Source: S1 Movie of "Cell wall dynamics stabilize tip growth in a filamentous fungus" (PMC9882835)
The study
The authors image live hyphae of the fungus Aspergillus nidulans to map cell wall thickness and secretory vesicles during tip growth and after perturbations.

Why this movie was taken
It is part of the introduction of the thickness-mapping method. It covers 3 growing mature hyphae, with no perturbation mentioned. The frames are computed maps, not raw fluorescence: the plasma membrane (inner wall face) is labelled with a GFP-PH domain and the outer wall face with a far-red lectin (ConA or WGA; which one is not stated), and the distance between the two signals in a confocal mid-plane gives local thickness h. Colour bar: 0 nm (dark blue) to 200 nm (dark red). The first and last frames differ in layout, so the hyphae are probably shown one after another, with the clock restarting for each; this is not stated. Printed clock: 0 min in the first frame, 23 min in the last; the text mentions one frame per minute. Black scale bar: length not given for this movie (2 µm in the related figure).

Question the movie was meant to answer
How is wall thickness distributed around a growing hypha, and does it change over time?

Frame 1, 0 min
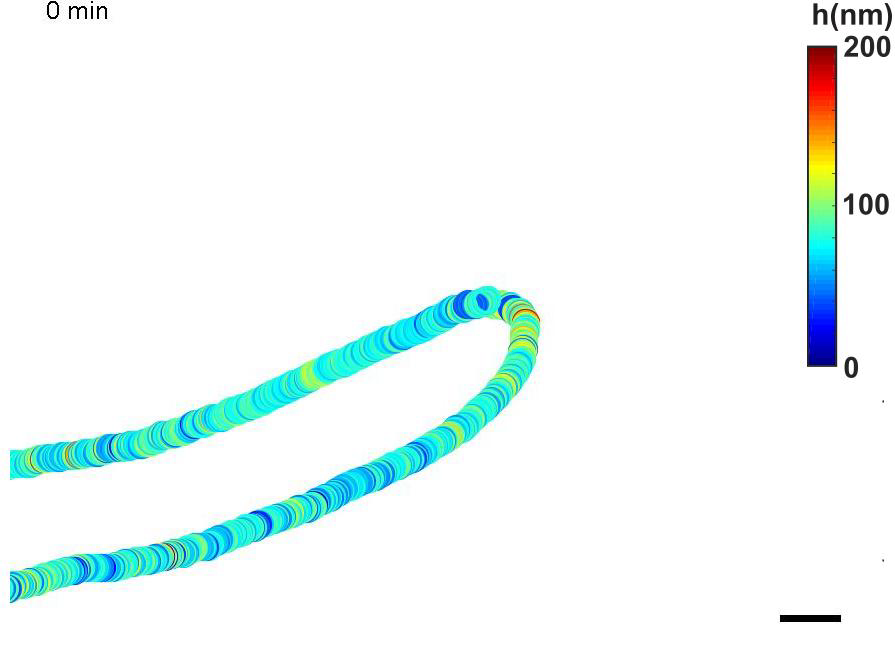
This is the apical part of an *Aspergillus nidulans* hypha, a turgor-pressurised tube that elongates only at its tip. In filamentous fungi, secretory vesicles travel along the cytoskeleton to the Spitzenkörper and fuse at the apex, adding membrane and delivering wall synthases and other wall proteins. Chitin and glucans are then made largely at the plasma membrane and cross-linked as the wall passes back into the flanks. Turgor stretches and thins the young wall, so a growing tip must match secretion and synthesis to expansion or risk bursting. The map tests that balance by measuring the gap between the membrane (GFP-PH) and the outer wall surface (lectin); the width of the drawn band is not the wall's thickness.

At this first time point the wall is thin and fairly even, mostly about 60–90 nm along both flanks and around the dome, with no obvious gradient from tip to shank. Short stretches reach about 100–110 nm. The extremes cluster near the apex, where spots below about 40 nm lie close to a few above 120 nm. These could be real local imbalances between deposition and stretching, but neighbouring points differ so sharply that measurement noise probably contributes. Growth itself cannot be judged from one frame.

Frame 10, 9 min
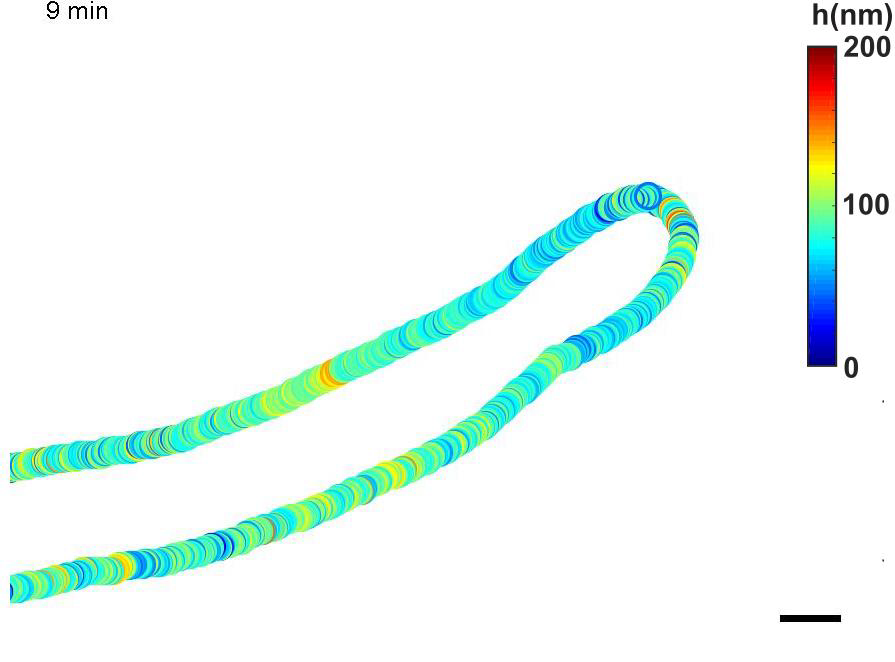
The hypha extends at a fairly steady pace while its wall stays closed and thin, so wall supply is broadly keeping up with expansion. The dome advances about 3.1 scale-bar lengths in 9 min (near 0.7 µm/min if the bar is 2 µm), while the older flanks barely move, as expected for growth confined to the tip. From about 3–4 min both flanks pinch in slightly behind the dome and the tip swings toward the upper flank, steepening its course by roughly 15°. The zone of secretion has probably shifted to that side and briefly widened.

The new subapical wall mostly reads about 65–80 nm, whereas older wall reads about 80–95 nm and has gained some 8 nm on both flanks since the start. A simple shift between the two channels would thicken one flank at the other's expense, so wall material is probably still added after the tip has passed, as described for *Neurospora* (PMC7389182); a slow change in labelling or focus is not excluded. One patch on the upper flank thickens from about 100 to 130 nm, so it is probably real local deposition. Apical extremes come and go within minutes, but the apex as a whole usually reads 5–30 nm thicker than the wall just behind it.

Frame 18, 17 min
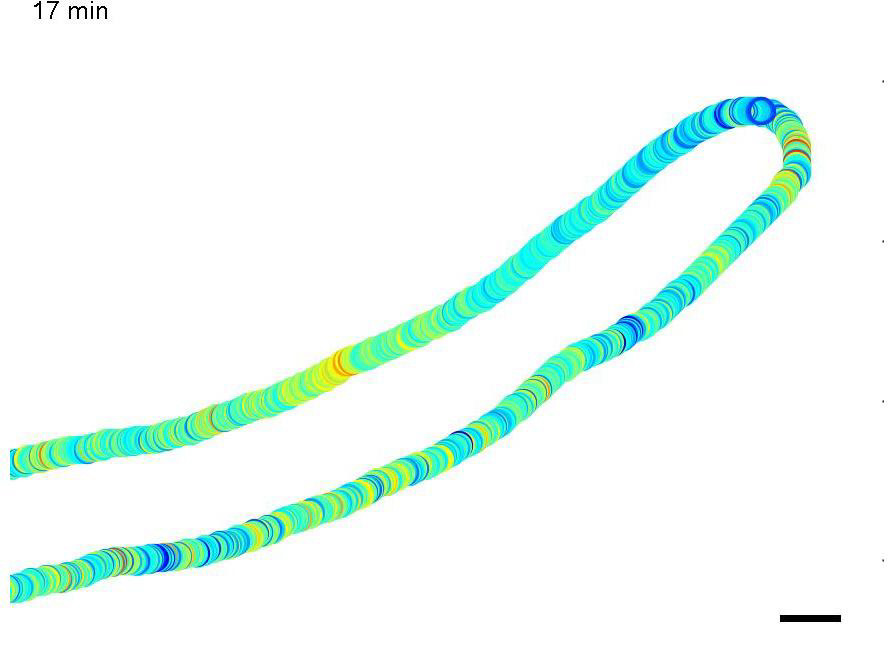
The hypha keeps extending by tip growth, advancing about 2.4 scale-bar lengths in 8 min (about 0.6 µm/min if the bar is 2 µm), a little slower than before. Its course stays steep until about 13 min, then begins to flatten. The notch on the lower flank keeps its shape and creeps forward only about 0.3 of a bar while the dome moves on, so the wall there has stiffened enough to hold its form.

The newest wall on the upper flank is still about 65–75 nm, but wall laid down there by 9–10 min rises from about 68 to 79 nm, supporting continued deposition after the tip passes. The thick patch wavers between about 117 and 130 nm without returning to its starting value, and the stretch around it reading above 100 nm has lengthened to about 1.5 bars, so the earlier local thickening has lasted.

At and just beside the growth apex the wall repeatedly reads thick, exceeding 170 nm around 13–14 min, then falling to roughly 120–150 nm. Because this zone travels with the tip, it may reflect bursts of secretion outpacing stretching; channel misalignment or a poorly resolved membrane at the curved apex could also produce it.

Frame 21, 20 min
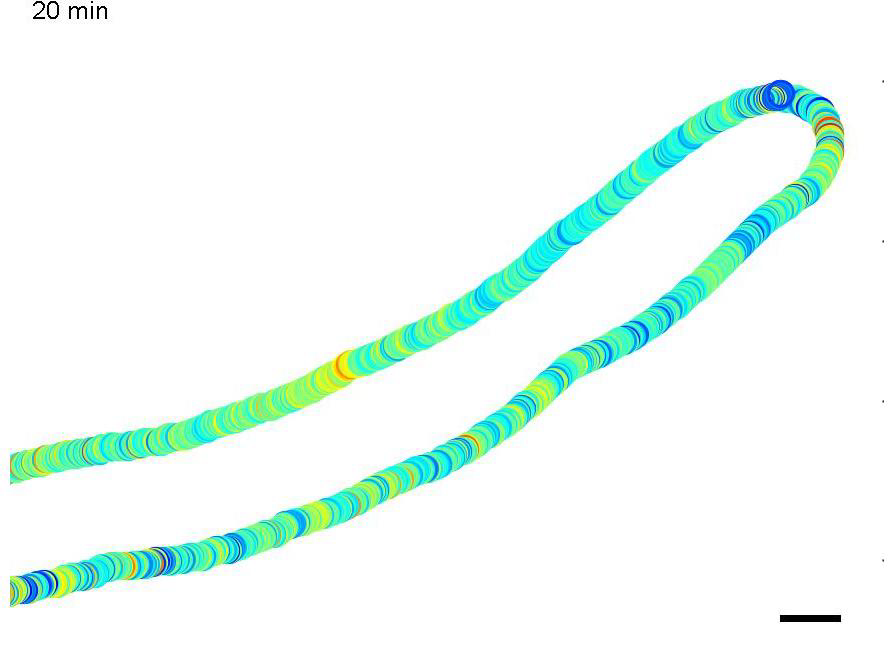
The hypha keeps extending at its tip without a burst or a pause, but it has slowed: it advances about half a scale-bar length in 3 min (about 0.35 µm/min if the bar is 2 µm), roughly half its pace in the first 9 min. A shallow new waist appears just behind the dome on the flank that already carries the notch, and the course continues to flatten toward that side, so the zone where wall is added has probably shifted that way.

The apical region reads thick at 17 min, has a spot near the top of the scale at 18, falls mostly below 110 nm at 19, then exceeds 150 nm in places at 20. At this growth rate stretching could hardly halve a wall in one minute, so these extremes are more likely measurement error than secretion bursts. The moderate apical excess over the wall just behind it is steadier, although it too disappears at 19 min.

The older flank's thick patch holds near 120–130 nm, peaking around 140–150, which supports a persistent local thickening. Wall laid down on that flank earlier in the movie, which read about 65–70 nm when new, now reads about 75–85 nm, so the flank is thickening more widely than in that patch alone, even as the tip slows.

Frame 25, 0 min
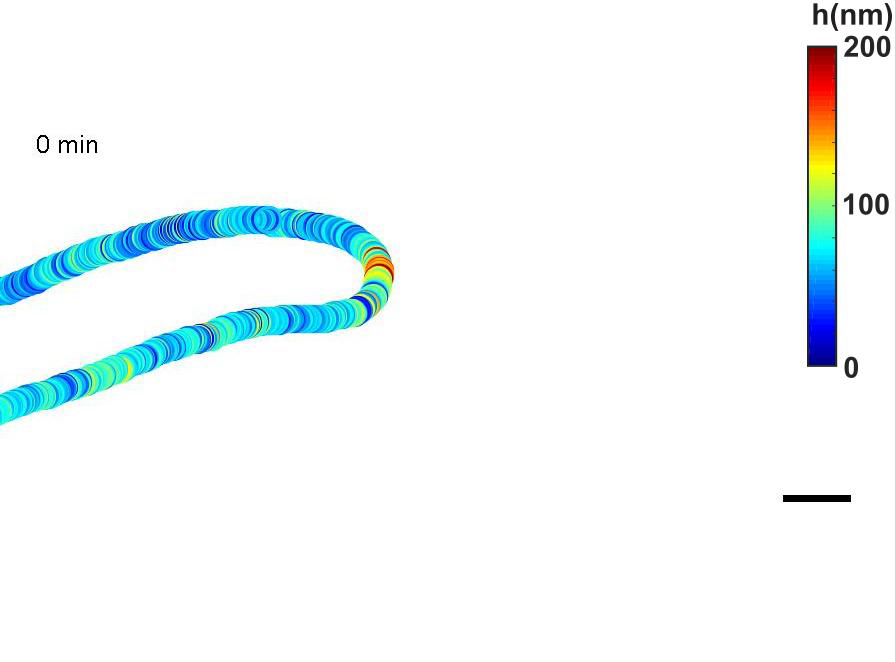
The clock has restarted and the layout has changed, so this is almost certainly a second hypha; the differences from 20 min are between cells, not wall remodelling. Growth cannot be judged from its first time point.

This hypha also has a closed, thin wall, mostly about 50–75 nm. That is slightly below the first hypha's starting range, so cells may set somewhat different balances between wall supply and expansion, although a small calibration offset could do the same. Neither flank shows a clear tip-to-shank gradient, apart from a stretch near 90–120 nm farther back on one side.

The foremost wall reads about 120–170 nm, beside a shoulder spot below about 30 nm. Fresh secretion could enrich apical wall, and the first hypha's apex also tended to read thicker than the wall behind it. There the thick readings lay, on average, between the growth axis and the image direction this tip now faces, so a direction-dependent offset between the two channels is neither supported nor excluded. A patch that follows image direction rather than the growth axis would support it.

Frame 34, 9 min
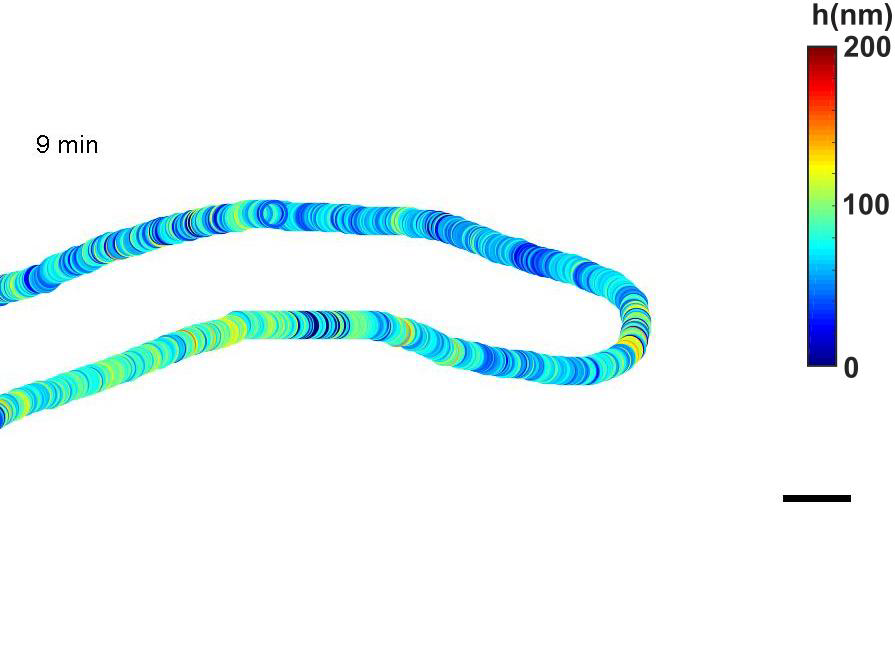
This second hypha extends by tip growth at a nearly steady pace and turns modestly toward the lower flank from about 3–4 min. Its apex advances almost four scale-bar lengths in 9 min (about 0.9 µm/min if the bar is 2 µm), faster than the first hypha. The older flanks stay put and the bend remains in the new wall, so the wall sets soon after it leaves the dome. Secretion has probably shifted toward the turning side.

The newest flanks mostly read 50–75 nm. The older wall on the turning side rises from about 70 to 85–90 nm, mostly by 6 min, while the opposite flank gains less. This fits one-sided continued deposition, although drifting channel alignment could contribute. Spots near zero persist within that older flank without bulging, so they are more likely measurement failures than real gaps.

Single thick spots at the apex wander, fade and return, sometimes beside near-zero values, so they remain doubtful. The apex as a whole, however, reads about 15–40 nm above the wall behind it at almost every minute, which fits wall being delivered thick and then stretched, or a steady bias at high curvature. The spots drift toward the turning side about as well as they fit image direction, leaving my offset idea unresolved.

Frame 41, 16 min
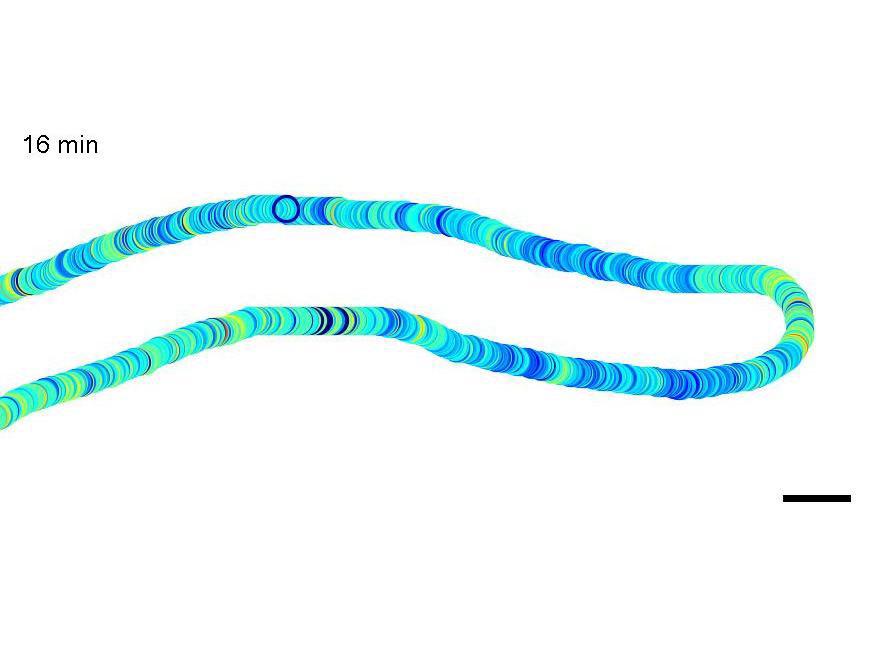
The hypha keeps growing at its tip at a fairly steady pace, with the apex advancing about 2.5 scale-bar lengths in 7 min (about 0.7 µm/min if the bar is 2 µm), somewhat slower than before. Its course drifts toward the lower flank until roughly 12 min, then swings back toward the upper flank, clearly so by 16 min. The secretion zone has probably recentred or swung to that side; the older wall keeps its bends.

The dome reads about 80–100 nm at most time points, with patches near 120, while the young flanks behind it remain nearer 50–70 nm. This difference lasts although single spots do not, so material added at the apex may be stretched thin as it moves back; curvature or channel offset could also raise the apical values. A near-zero spot at 11 min and one near 190 nm at 12 min are too brief to be remodelling.

Wall just behind the dome at 9 min shows no clear thickening 7 min later, and the older lower flank, which rose earlier, now holds at about 80–95 nm. This weakens my earlier suggestion of continued deposition, at least on this timescale and in this part of the cell.

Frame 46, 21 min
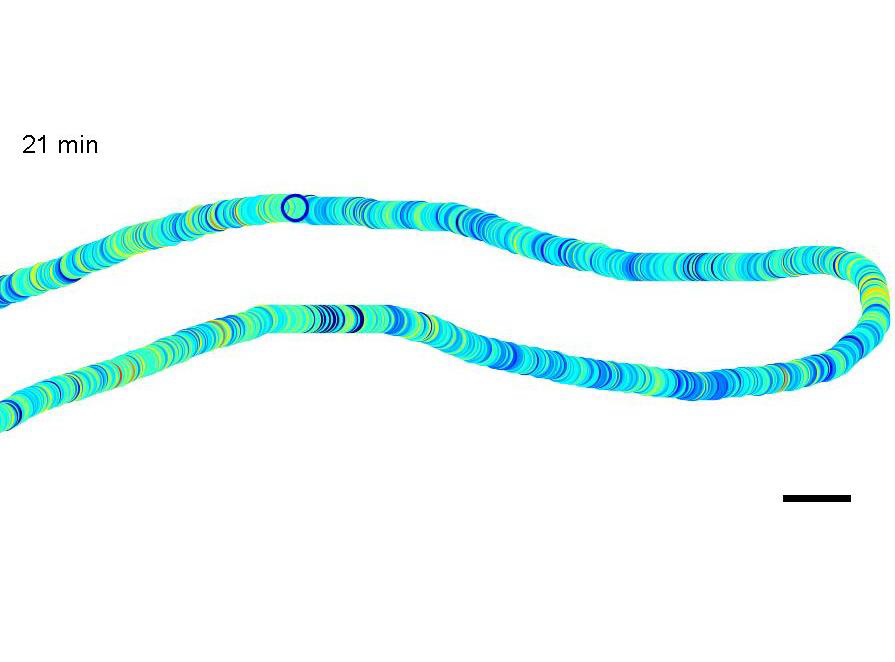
The hypha keeps growing at its tip but slows, its apex advancing about 1.2 scale-bar lengths in 5 min (about 0.45 µm/min if the bar is 2 µm), half its opening pace. It continues turning toward the upper flank: from about 19 min the new upper shoulder bulges outward while the opposite side sweeps up to meet the apex. The secretion zone has probably shifted that way; the older bends stay fixed.

The foremost wall mostly reads about 80–100 nm with patches of 110–130 nm, and these sit toward the turning side by 19–21 min. Having earlier drifted with the downward turn, they now follow the growth axis, which weakens my fixed-offset idea. It fits material-rich apical wall, though a bias from high curvature remains possible.

The upper flank now thickens along most of its length, its older part rising from about 72 to 83 nm in 5 min, while the lower flank hardly changes. This could be later deposition, but one-sided change over so much wall also fits drifting channel alignment. One thin stretch of lower subapical wall stays at about 45–60 nm without bulging, so thinness alone does not make it yield; cross-linking probably stiffens it. Near-zero spots recur where the flanks run horizontally, suggesting a contour-fitting error.

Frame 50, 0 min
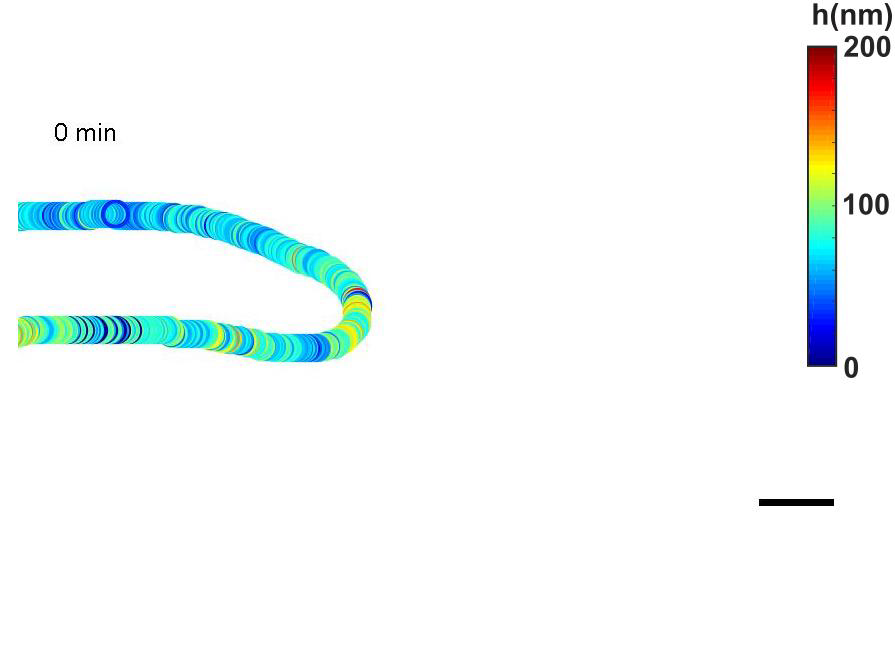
The restarted clock and new layout almost certainly introduce the third hypha, so differences from 21 min are between cells, and growth cannot be judged yet. Its tip is lopsided: the upper flank slopes in gradually while the lower flank stays full almost to the dome, so the tip has probably turned toward the lower side recently, by a shift in where vesicles deliver wall.

Its wall is closed and thin like the others, mostly about 50–75 nm along the upper flank. The lower flank is more variable, often 70–100 nm with narrow stretches near 120–140 nm. This could be real asymmetry or a small residual channel offset.

The foremost wall reads about 100–130 nm, beside a spot near 190 nm that abuts one near zero. Thick apical readings thus recur in all three cells, fitting material-rich young wall or a shared high-curvature bias; the abutting extremes look like fitting error. Near-zero spots again fall where the lower flank runs horizontally, supporting the contour-fitting explanation.

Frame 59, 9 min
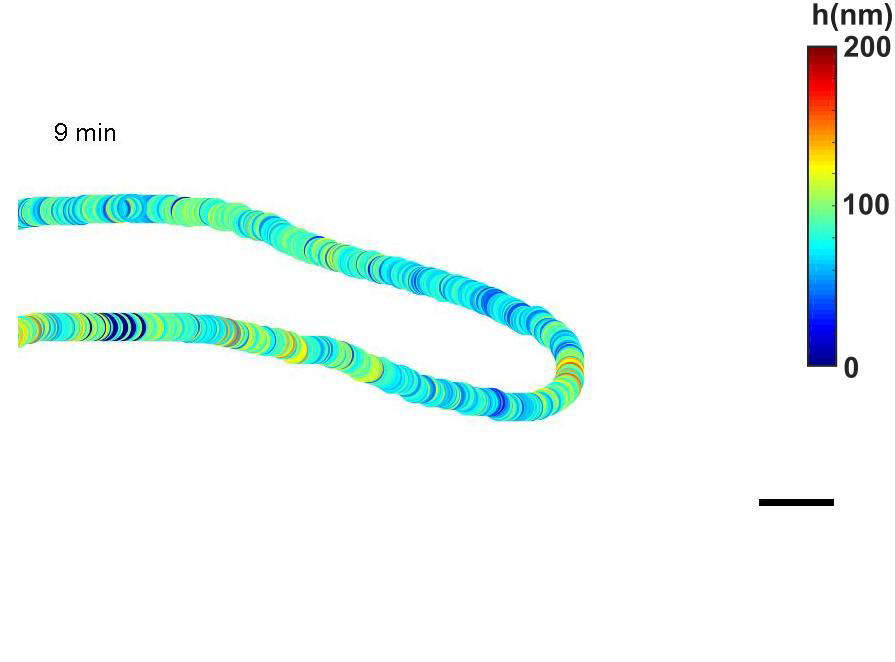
The third hypha extends steadily by tip growth, its apex advancing about three scale-bar lengths in 9 min (about 0.67 µm/min if the bar is 2 µm). It keeps heading toward the lower side, supporting the earlier inference of a recent turn. A shallow bend stays in the lower flank after the dome passes, so wall there has already set while secretion continues to be directed obliquely.

The apical wall reads about 90–105 nm overall, with patches of 130–150 nm and brief peaks above 170, and this thick zone travels with the dome, centred near the growth axis. The wall left behind mostly reads 65–85 nm, consistent with material-rich apical wall being stretched as it joins the flanks; a curvature bias remains possible.

The older upper flank rises from about 60–70 to 80–85 nm, and parts of the lower flank also gain 10–20 nm. Thickening on both sides is hard to explain by a simple shift between the channels, so later deposition is plausible, though a general drift in the measurement could do the same. Near-zero spots come and go on the horizontal part of the upper flank without bulging, so they are probably measurement failures.

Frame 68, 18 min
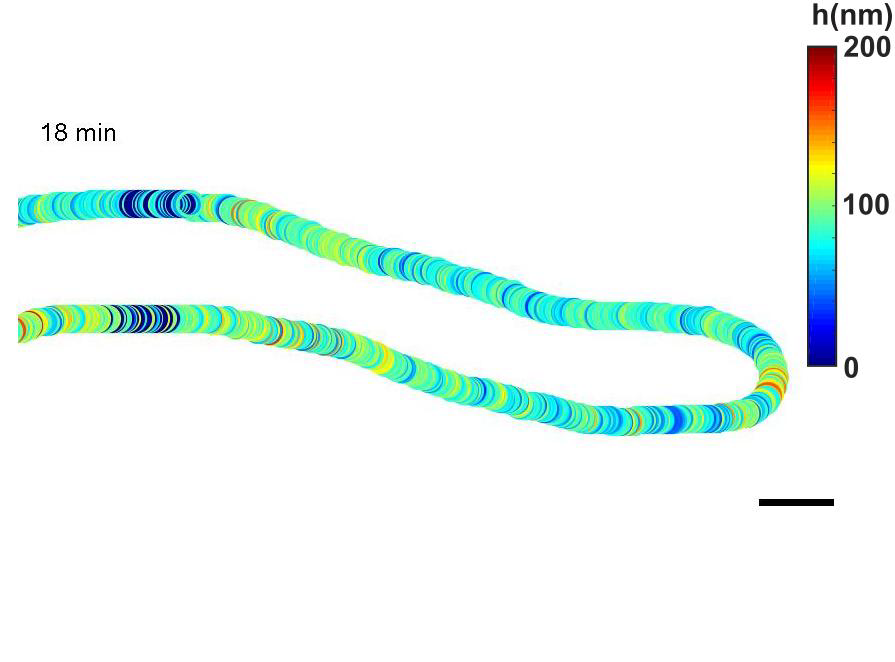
The third hypha keeps elongating at its tip but turns from its oblique, downward heading to run almost straight, advancing about 2.7 scale-bar lengths in 9 min (about 0.6 µm/min if the bar is 2 µm), perhaps slowing a little after 15 min. From about 13 min the upper shoulder swells outward and leaves a concave bend that stays put as the tip moves on. The secretion zone has probably shifted toward that side, and the new wall then set.

The most extreme apical readings are brief: near 200 nm at 10 min and again on the upper shoulder at 12 min. The 12 min peak precedes the swelling, but it vanishes within a minute, so it is probably measurement error. A moderate excess is steadier, the apex as a whole reading about 85–105 nm, usually 10–25 nm above the wall behind it, so material-rich apical wall or a curvature bias remains possible.

The newer upper flank rises from about 68 to 84 nm, and lower wall formed before 9 min from about 85 to 93 nm. Gains on both flanks support later deposition over a channel shift, tentatively, since a general drift in the measurement could mimic it. Near-zero readings persist on horizontal wall without bulging, again suggesting contour-fitting failure.

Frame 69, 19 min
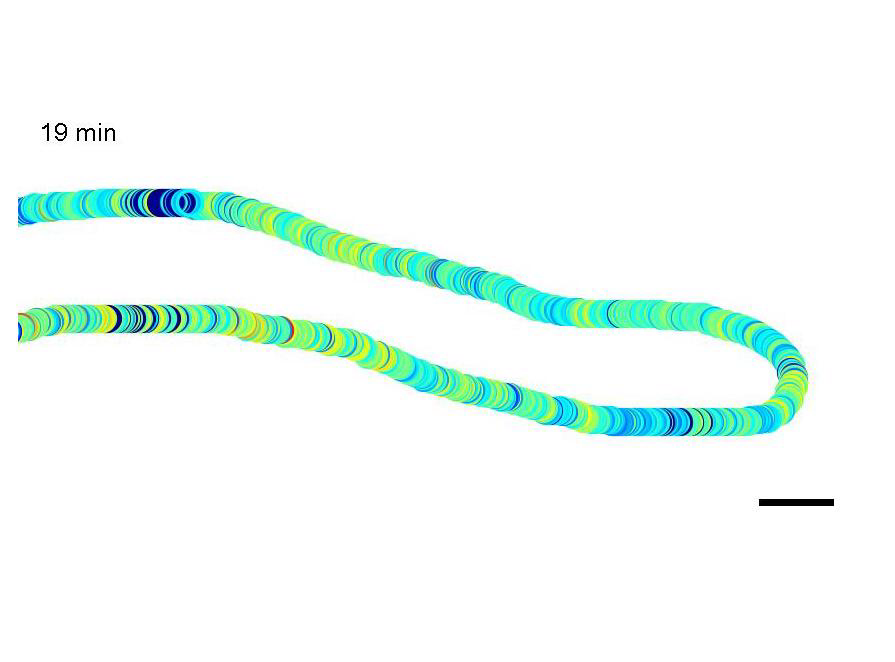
The third hypha keeps elongating at its tip on an almost straight course, with the apex advancing about a quarter of a scale-bar length in 1 min (about 0.5 µm/min if the bar is 2 µm), near its earlier pace. The dome stays rounded and its lower shoulder fills out, while the bends behind it hold still. Secretion is therefore probably centred on the new axis, and the wall behind has set.

If the colour scale is unchanged, since its bar is now absent, the foremost patch falls from about 130–150 nm to mostly 90–120 nm, with thin spots just above it, and the apex as a whole now reads barely thicker than the wall behind. Stretching alone could thin it that quickly only if supply nearly stopped, yet growth stays even and the dome does not bulge. Measurement variation is more likely for so fast a change. The excess seen at most earlier times therefore needs to be followed longer before it is called lost.

The flanks mostly remain near 60–110 nm; one minute shows no convincing new thickening.

